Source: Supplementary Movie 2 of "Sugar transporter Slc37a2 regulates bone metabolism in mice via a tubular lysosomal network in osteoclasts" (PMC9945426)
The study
The authors ask where the membrane transporter Slc37a2 is located in osteoclasts, the large multinucleated cells that digest bone, and what it does in these cells and in mouse bone.

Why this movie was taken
It is one of a set comparing Slc37a2 with markers of different organelles in live cells. Osteoclasts grown from mouse bone marrow monocytes were microinjected in the nucleus with plasmids and imaged the next day by time-lapse confocal microscopy (60X; glass-bottom dish according to the methods). Green is emGFP-Slc37a2 (isoform 2 construct); red is mCherry-Rab5, a marker of early endosomes. Columns from left: green, red, overlay. The top row is the wider view; the bottom row enlarges the white box. Yellow dashed circles mark nuclei (as defined for Movie 1). Frames are 3.9 s apart; the label reads "3.9sec/5min", playback 11 fps. There is no running clock. Scale bars 10 µm in both rows.

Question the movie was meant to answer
How do the shape, position and movement of the Slc37a2 signal compare with those of the Rab5 signal?

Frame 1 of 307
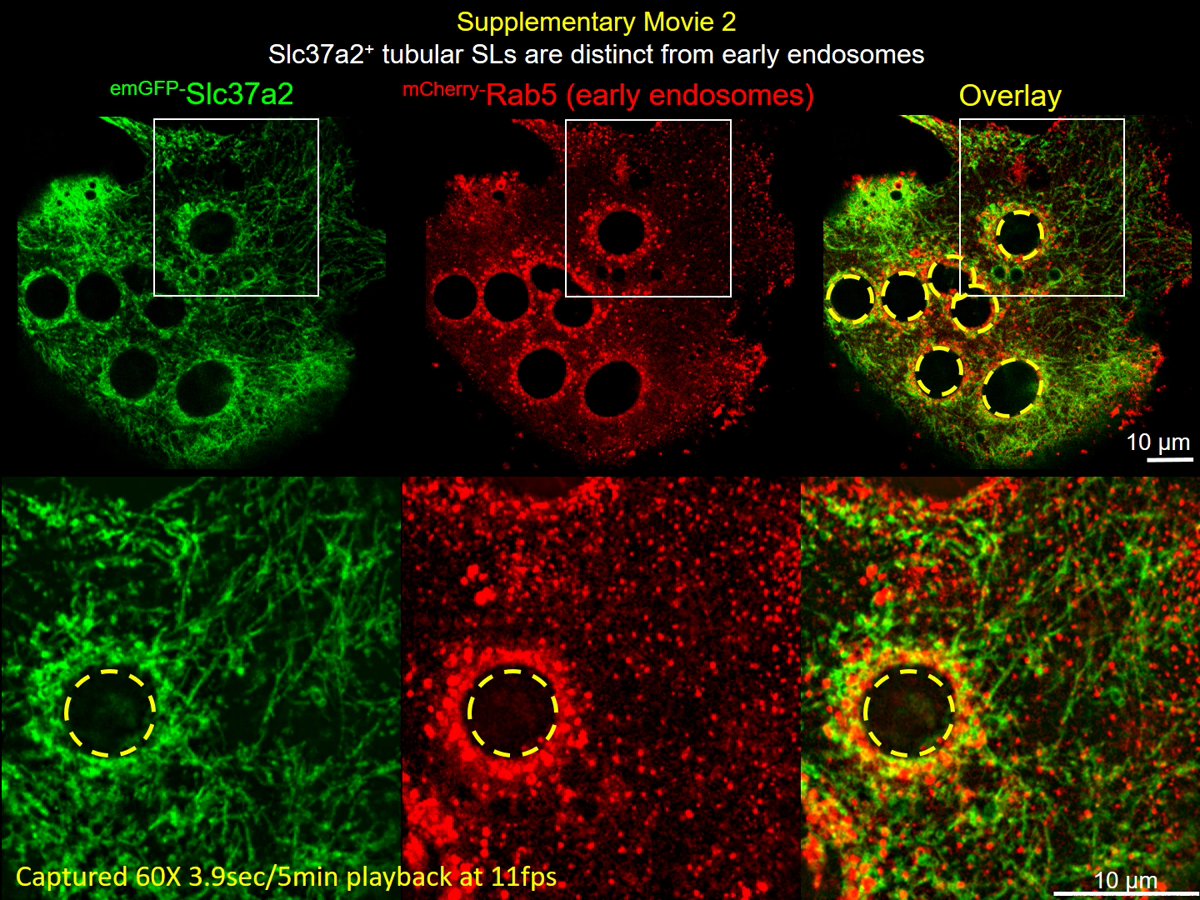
This osteoclast, a giant cell made by fusion of monocyte-lineage precursors, keeps two membrane systems in one shared cytoplasm, with at least seven nuclei in view. On bone, osteoclasts send secretory lysosomes to the plasma membrane, where fusion builds the ruffled border and releases acid and proteases such as cathepsin K. Here the cell sits on glass, so the movie tests organelle identity and traffic rather than resorption. Rab5 is a small GTPase that marks early endosomes and drives their tethering and fusion as they sort internalised cargo.

At the start, Slc37a2 marks long, thin tubules, many several micrometres long, that crowd around the nuclei and spread through the cytoplasm as a loose, sometimes branching or crossing web. Their straight runs suggest extension along microtubules, which are not labelled. Rab5 instead marks separate puncta throughout the cytoplasm, with larger ones packed around the nucleus and some clustered at the cell margin.

Away from the nucleus the two markers are largely separate. The perinuclear overlap may reflect real contact or shared membrane, or just crowding below the resolution limit; whether the signals move together should help decide. Both proteins come from injected plasmids, so overexpression could alter organelle shape or size.

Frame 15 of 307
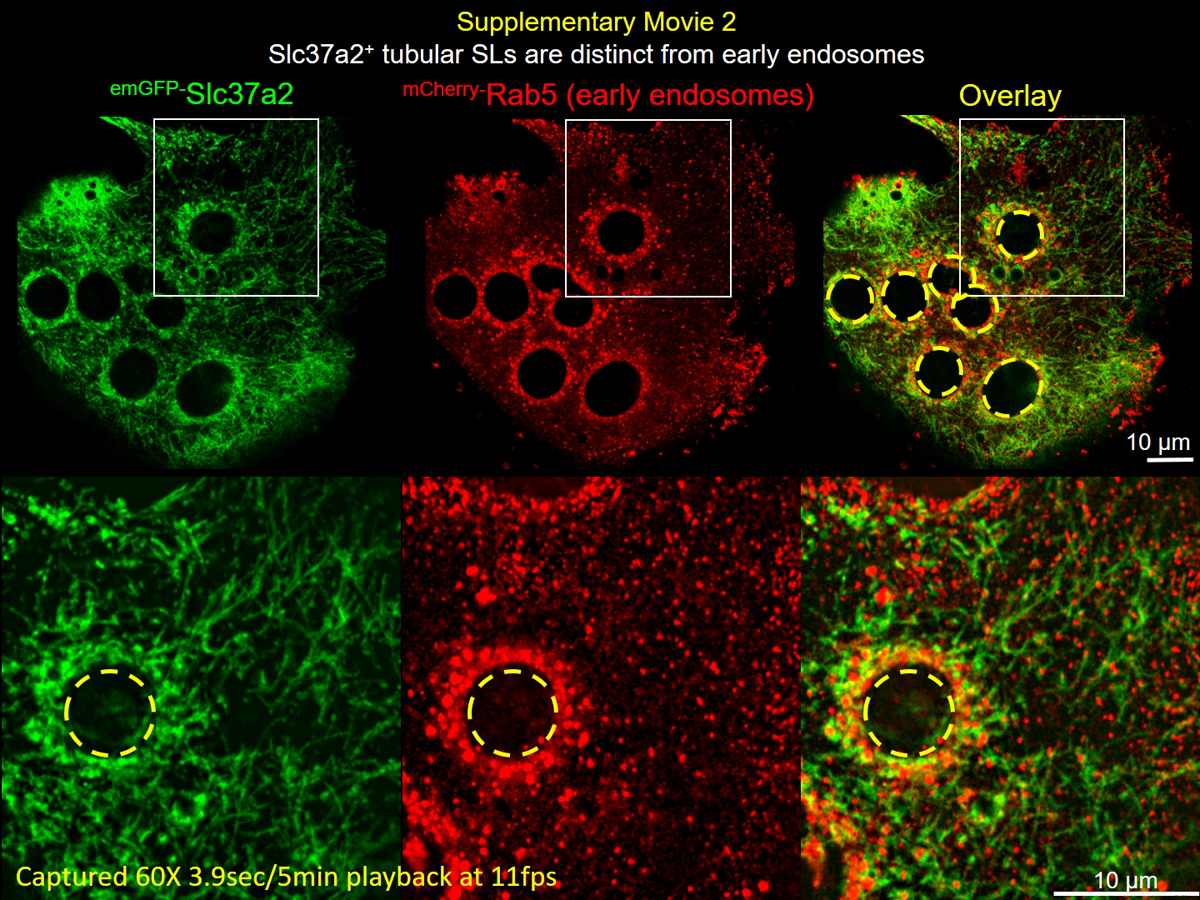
The Slc37a2 compartment is remodelling quickly while the larger Rab5 endosomes barely move. Beside the enlarged nucleus, a long tubule running out through the sparse cytoplasm at the start is no longer there, and other tubules in the web have changed course. Slc37a2 membrane also appears as small curved or ring-like profiles near the nucleus; the one just below it borders a dark space that was already there at the start, so it is probably a vacuole. The lost tubule could have retracted, slid away, broken up or left the focal plane; these frames cannot say which. Motor-driven pulling along microtubules is a likely cause.

The Rab5 collar around the nucleus and the cluster of large endosomes above it hold their positions, so slowness belongs to this perinuclear pool rather than to Rab5 endosomes in general: the small peripheral puncta rearrange at least as fast as the tubules among them. Rab5 shows no matching line where the tubule was lost, which favours separate compartments away from the nucleus. Perinuclear overlap remains unresolved.

The file shows each captured image two or three times, so this interval holds only five steps of 3.9 s, about 20 s.

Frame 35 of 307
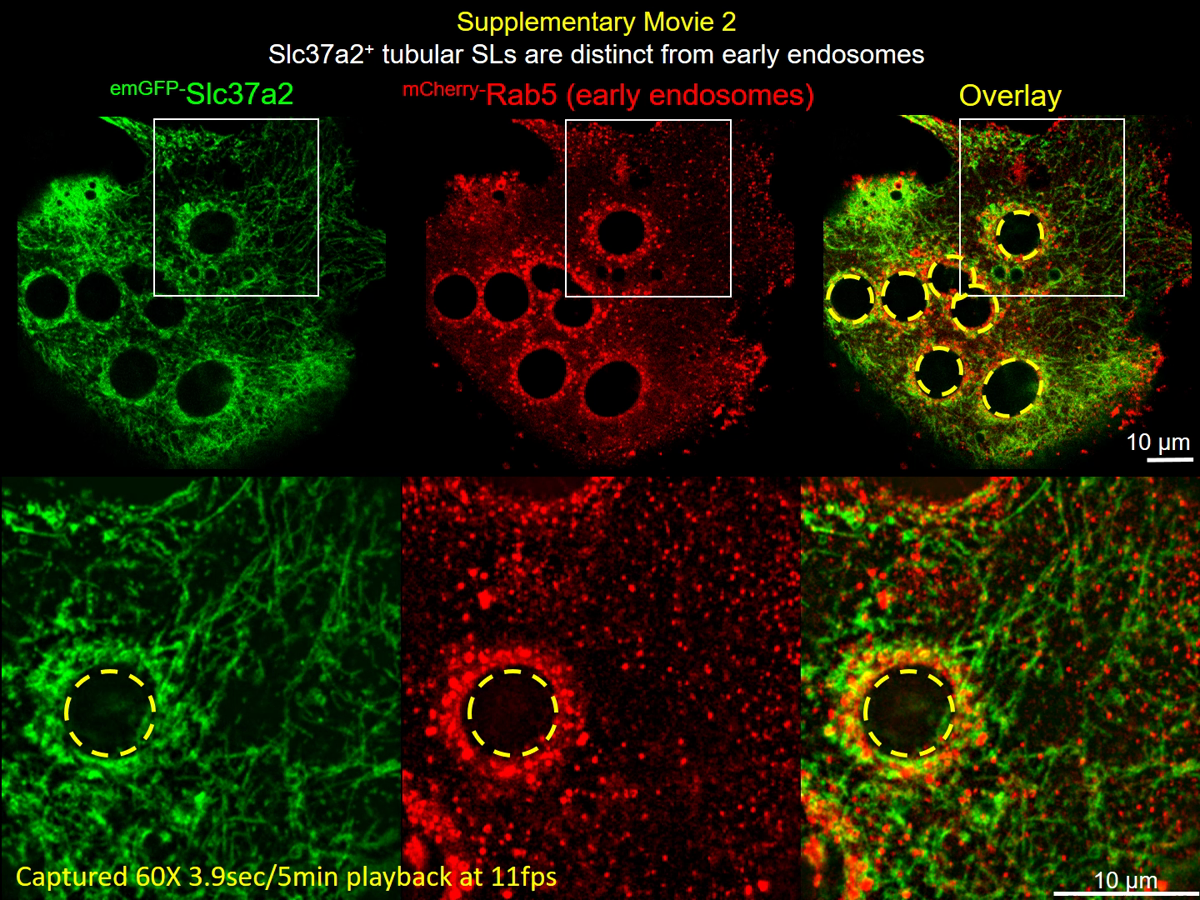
The Slc37a2 network is extending again: long tubules now fan outward from beside the nucleus toward the cell edge, in roughly parallel, straighter runs than before. This strengthens over the second half of the interval, and by the end a few tubules also cross the sparse cytoplasm, so the loss noted earlier was not a general collapse. The shared direction suggests that motors pull the membrane along a common set of microtubules, though tubules sliding in or moving into focus would look similar. Below the nucleus, the round dark space keeps its place, still partly ringed by Slc37a2 membrane with Rab5 endosomes beside it, which fits a stable vacuole.

The Rab5 collar and the large endosomes above it stay put, and the peripheral endosomes remain punctate as tubules lengthen among them. Rab5 does not fill in along the new tubules, so their extension does not appear to recruit it. The perinuclear overlap is unchanged and still ambiguous. The wide view is a single still, so all the evidence for change comes from the enlarged region, here over about 27 s.

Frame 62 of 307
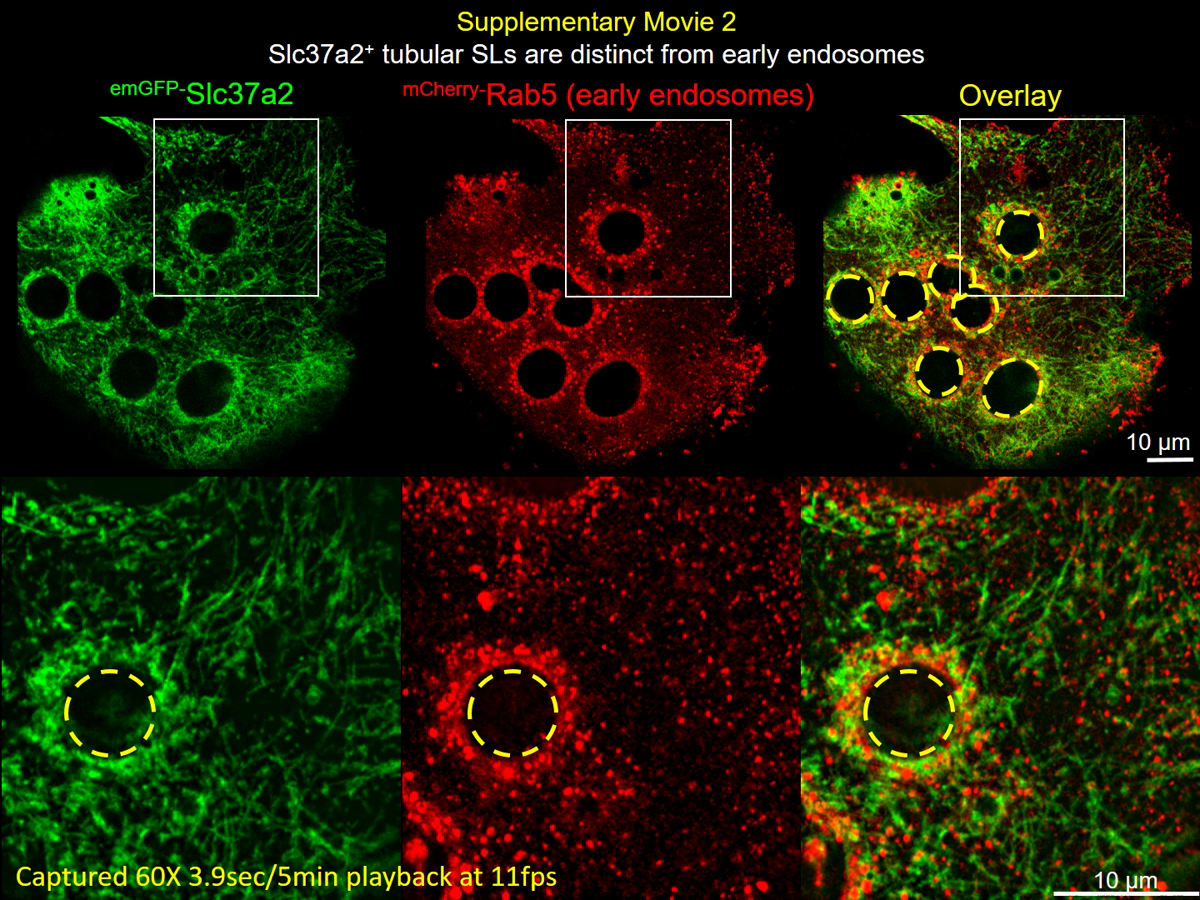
The Slc37a2 network keeps reorganising instead of simply growing. The outward fan persists through most of the interval, then by the end many of its long runs look like shorter, separate rods, still aligned toward the cell edge. The kept alignment suggests that the membranes stay on the same tracks, probably microtubules, while tubules break, slide or leave the focal plane; no single scission can be followed.

The large Rab5 endosome above the nucleus stays close to its place and the collar persists, though its individual endosomes become less distinct, partly because mCherry is bleaching. Rab5 remains punctate as the tubules change, again favouring separate carriers.

Below the nucleus, Rab5 puncta line part of a small round space mid-interval, and an Slc37a2 ring around it is clearer at the end. The space has kept its place since the start, so this is most likely one lasting vacuole with Slc37a2 on or against its limiting membrane and early endosomes docked or passing beside it. Being beside the same vacuole would not mean they share membrane.

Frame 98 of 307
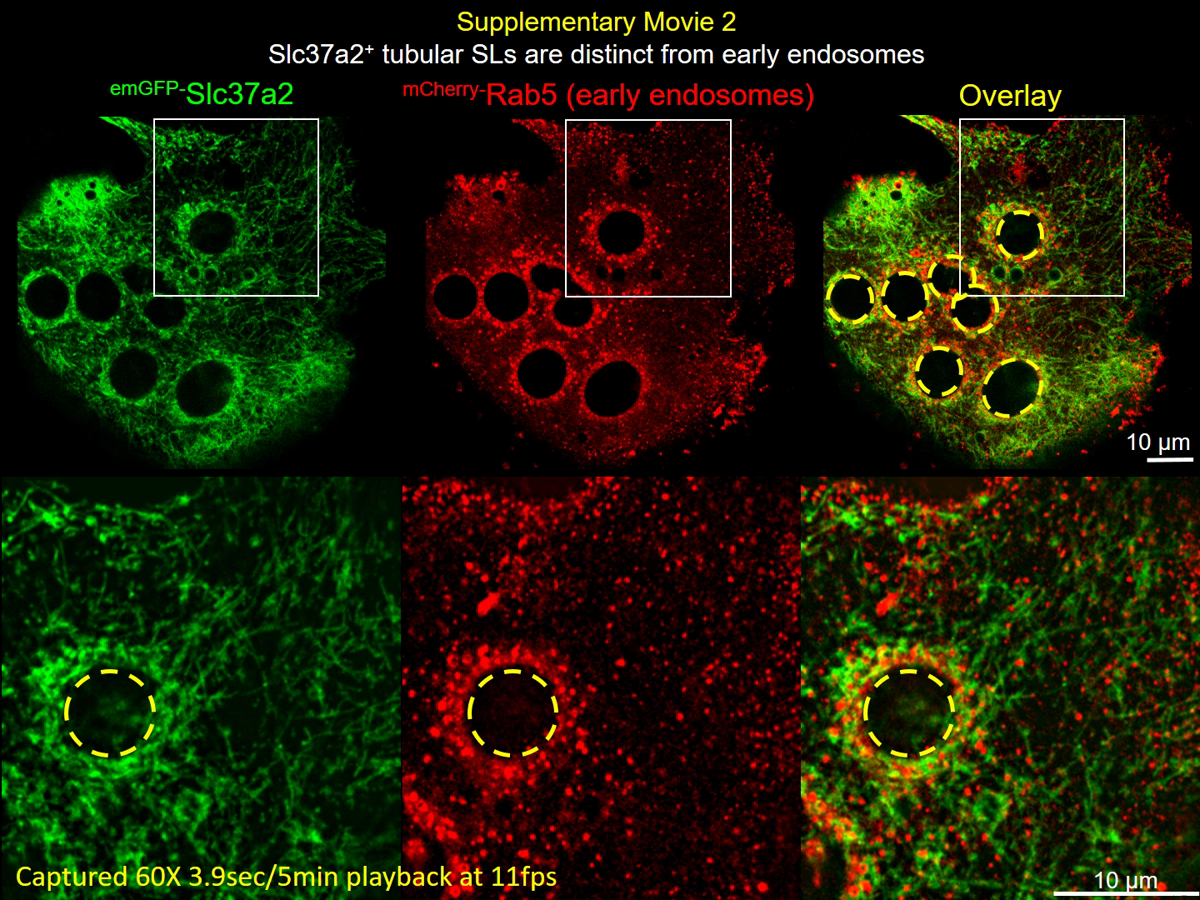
Rab5 and Slc37a2 meet on one line for the first time. In the cytoplasm beyond the nucleus, a bent Rab5 line a few micrometres long forms at the inner end of a long Slc37a2 tubule, then lies along that tubule's path for several images before breaking up, about 35 s in all. It is too long and sharp to be a spherical endosome, so it is probably a sorting tubule or stretched endosome. Lying along the same path suggests a shared microtubule or a brief contact; shared membrane is possible but not shown, because Rab5 marks only part of the tubule.

The Slc37a2 tubules meanwhile keep trading one layout for another. Long outward runs return mid-interval, including across the sparse cytoplasm beside the nucleus, but by the end a finer, more curved web has replaced much of the aligned fan. This suggests repeated extension and relaxation along tracks rather than steady growth, though focus shifts may contribute.

The large Rab5 endosome above the nucleus changes from rounded to elongated, and holds that shape to the end of the interval. Rab5 is known to promote tethering and fusion between early endosomes, so a docked or fusing neighbour is plausible; stretching or an emerging tubule would look similar. No matching Slc37a2 structure forms there. Perinuclear overlap remains unresolved.

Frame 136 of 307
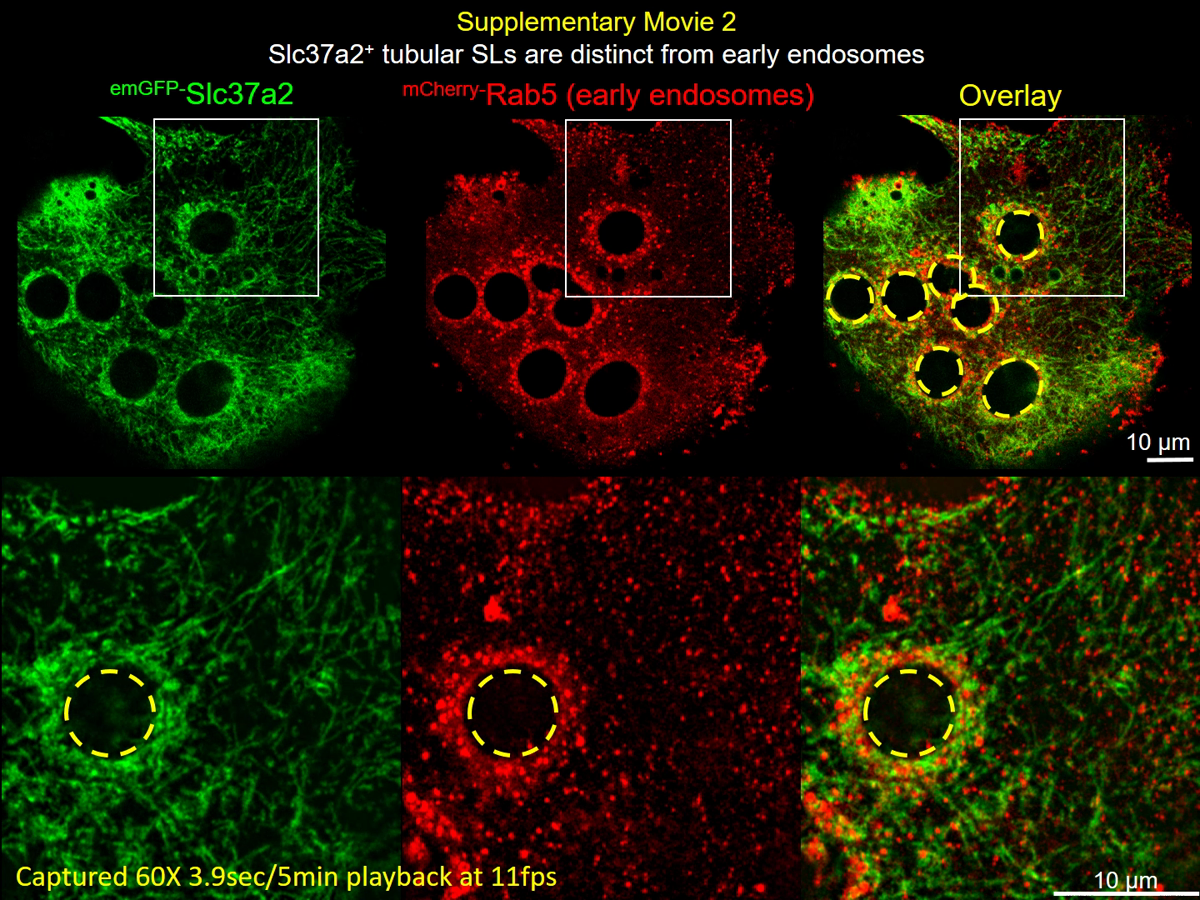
The Slc37a2 network gathers one long outward track out of the curved web. Several tubules line up from beside the nucleus toward the cell edge, and at the nearby margin a tubule runs smoothly where there had been shorter, beaded pieces. The rest of the web does not become more aligned, so this is local assembly rather than a return of the whole fan. It suggests a lasting track, probably a microtubule bundle, though fusion of tubules cannot be told from end-to-end alignment or overlap. Farther out, across the sparse cytoplasm, Slc37a2 membrane collects into a small knot with a ring about 1 µm across and tubules leading off it, perhaps a rounded lysosome that feeds or receives tubules.

The large Rab5 endosome above the nucleus stays a rod at first, then gradually becomes shorter and lobed, roughly triangular by the end, with a small dark lumen at its lower corner, while its centre shifts well under a micrometre closer to the nucleus. Clustered endosomes docking or fusing, a retracting extension, or rotation would all fit; the lumen favours a vacuolar endosome with extensions. No Slc37a2 tubule changes in step with it, and Rab5 does not line the new long run, again favouring separate carriers. The crowded collar still cannot settle the overlap there.

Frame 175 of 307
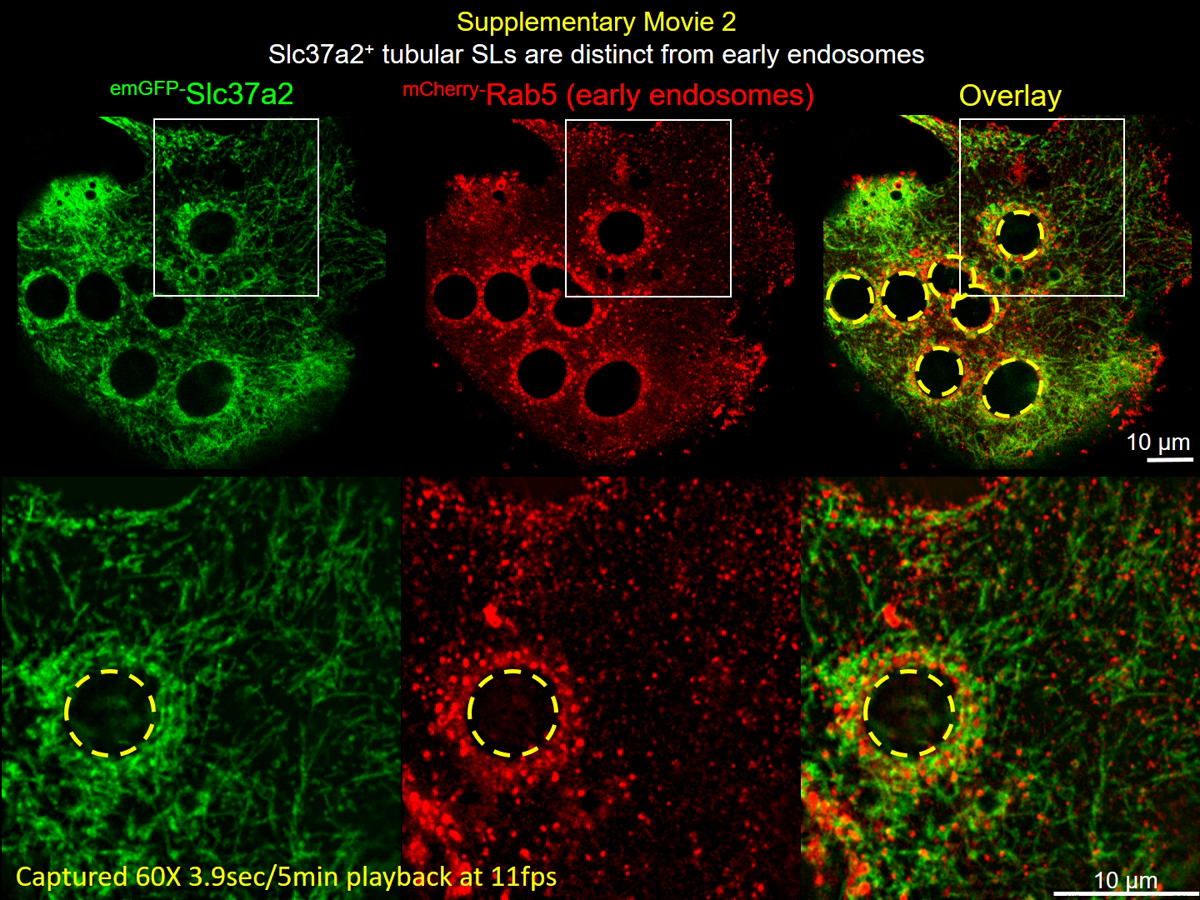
The Slc37a2 compartment has taken the long track apart again while staying tubular. The straight run from beside the nucleus toward the cell edge fades over the interval, leaving shorter, partly curved tubules in the same outward band, and the smooth tubule at the nearby margin becomes fragmented. Meanwhile, other tubules thread the sparse cytoplasm on the far side of the nucleus, and a long one appears in the periphery below the old track. The network is therefore probably redistributing along several tracks rather than shrinking, though focus drift could contribute.

Rab5 endosomes follow none of this. The large one goes from triangular to a rounded body with a short tail, so its shape fluctuates without a clear direction, while its centre edges closer to the nucleus. Peripheral Rab5 stays punctate.

Below the nucleus, Slc37a2 membrane still borders the dark round space in its original place, with Rab5 puncta at its rim, so this vacuole has outlasted several layouts of the tubules beside it. The wide view, a single still taken at another moment, shows dark vacuoles edged by Slc37a2 in the same area.

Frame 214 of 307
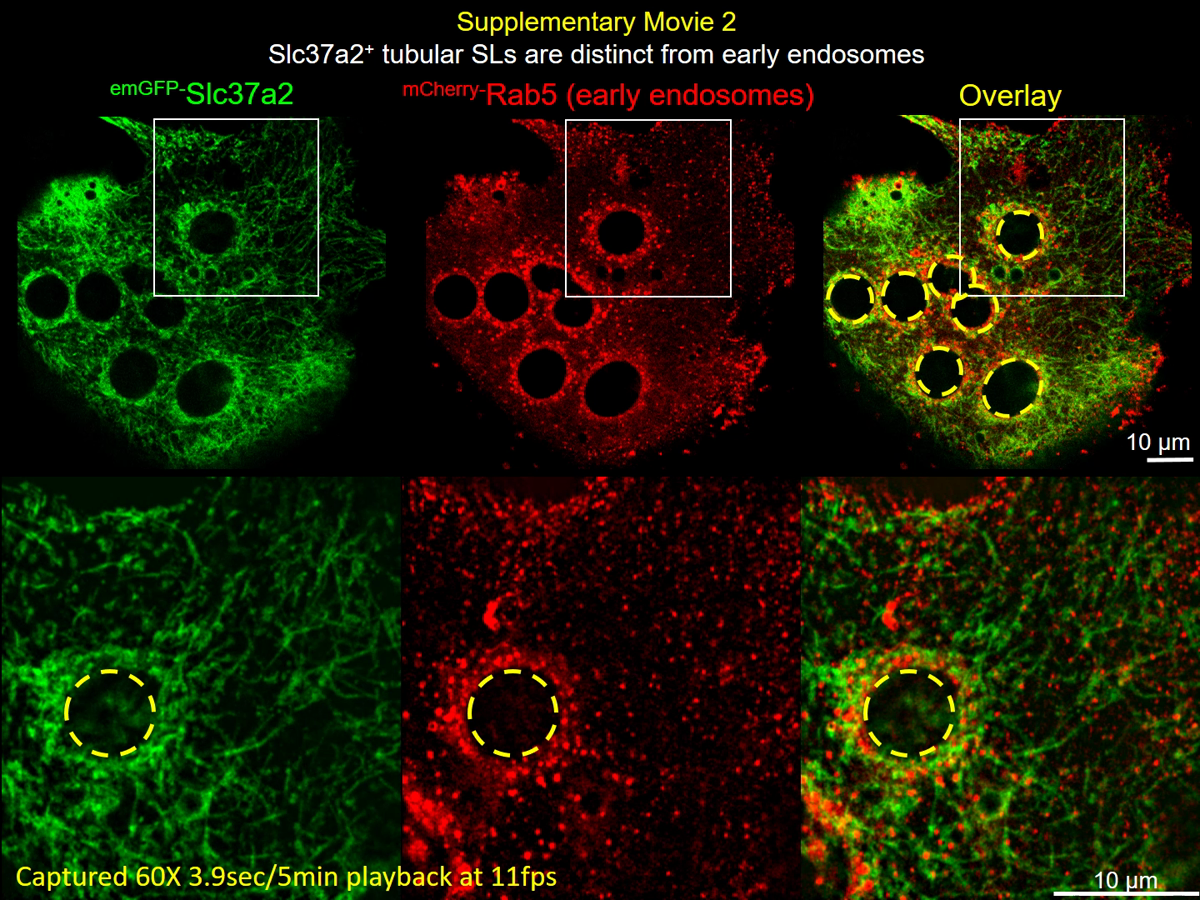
The Slc37a2 network is again rerouting its tubules without losing its tubular form. The long peripheral tubule that appeared in the last interval is no longer distinct, and by the end a slanting run reaches from the lower side of the nucleus toward the cell edge, among shorter, more curved pieces. One tubule vanishing as another appears suits carriers switching between microtubules, but sliding or focus drift would look alike.

The large Rab5 endosome stays anchored above the nucleus while its body-and-tail shape bends progressively into a narrow hook. It may be a flexing tubular extension, a cluster rearranging, or membrane curving around an unlabelled vacuole; no Slc37a2 ring lies inside the curve. Unlike the earlier flicker between shapes, this bend builds through the interval and lasts to its end. No Slc37a2 tubule visibly follows the hook.

Peripheral Rab5 stays mostly punctate, but late in the interval a small branched Rab5 figure flickers for about 10 s where Slc37a2 tubules converge. Like the earlier Rab5 line, it hints that endosomes and Slc37a2 carriers sometimes meet on the same tracks. Around the nucleus, the crowded Rab5 collar and Slc37a2 membrane still intermingle too closely to separate contact from shared membrane.

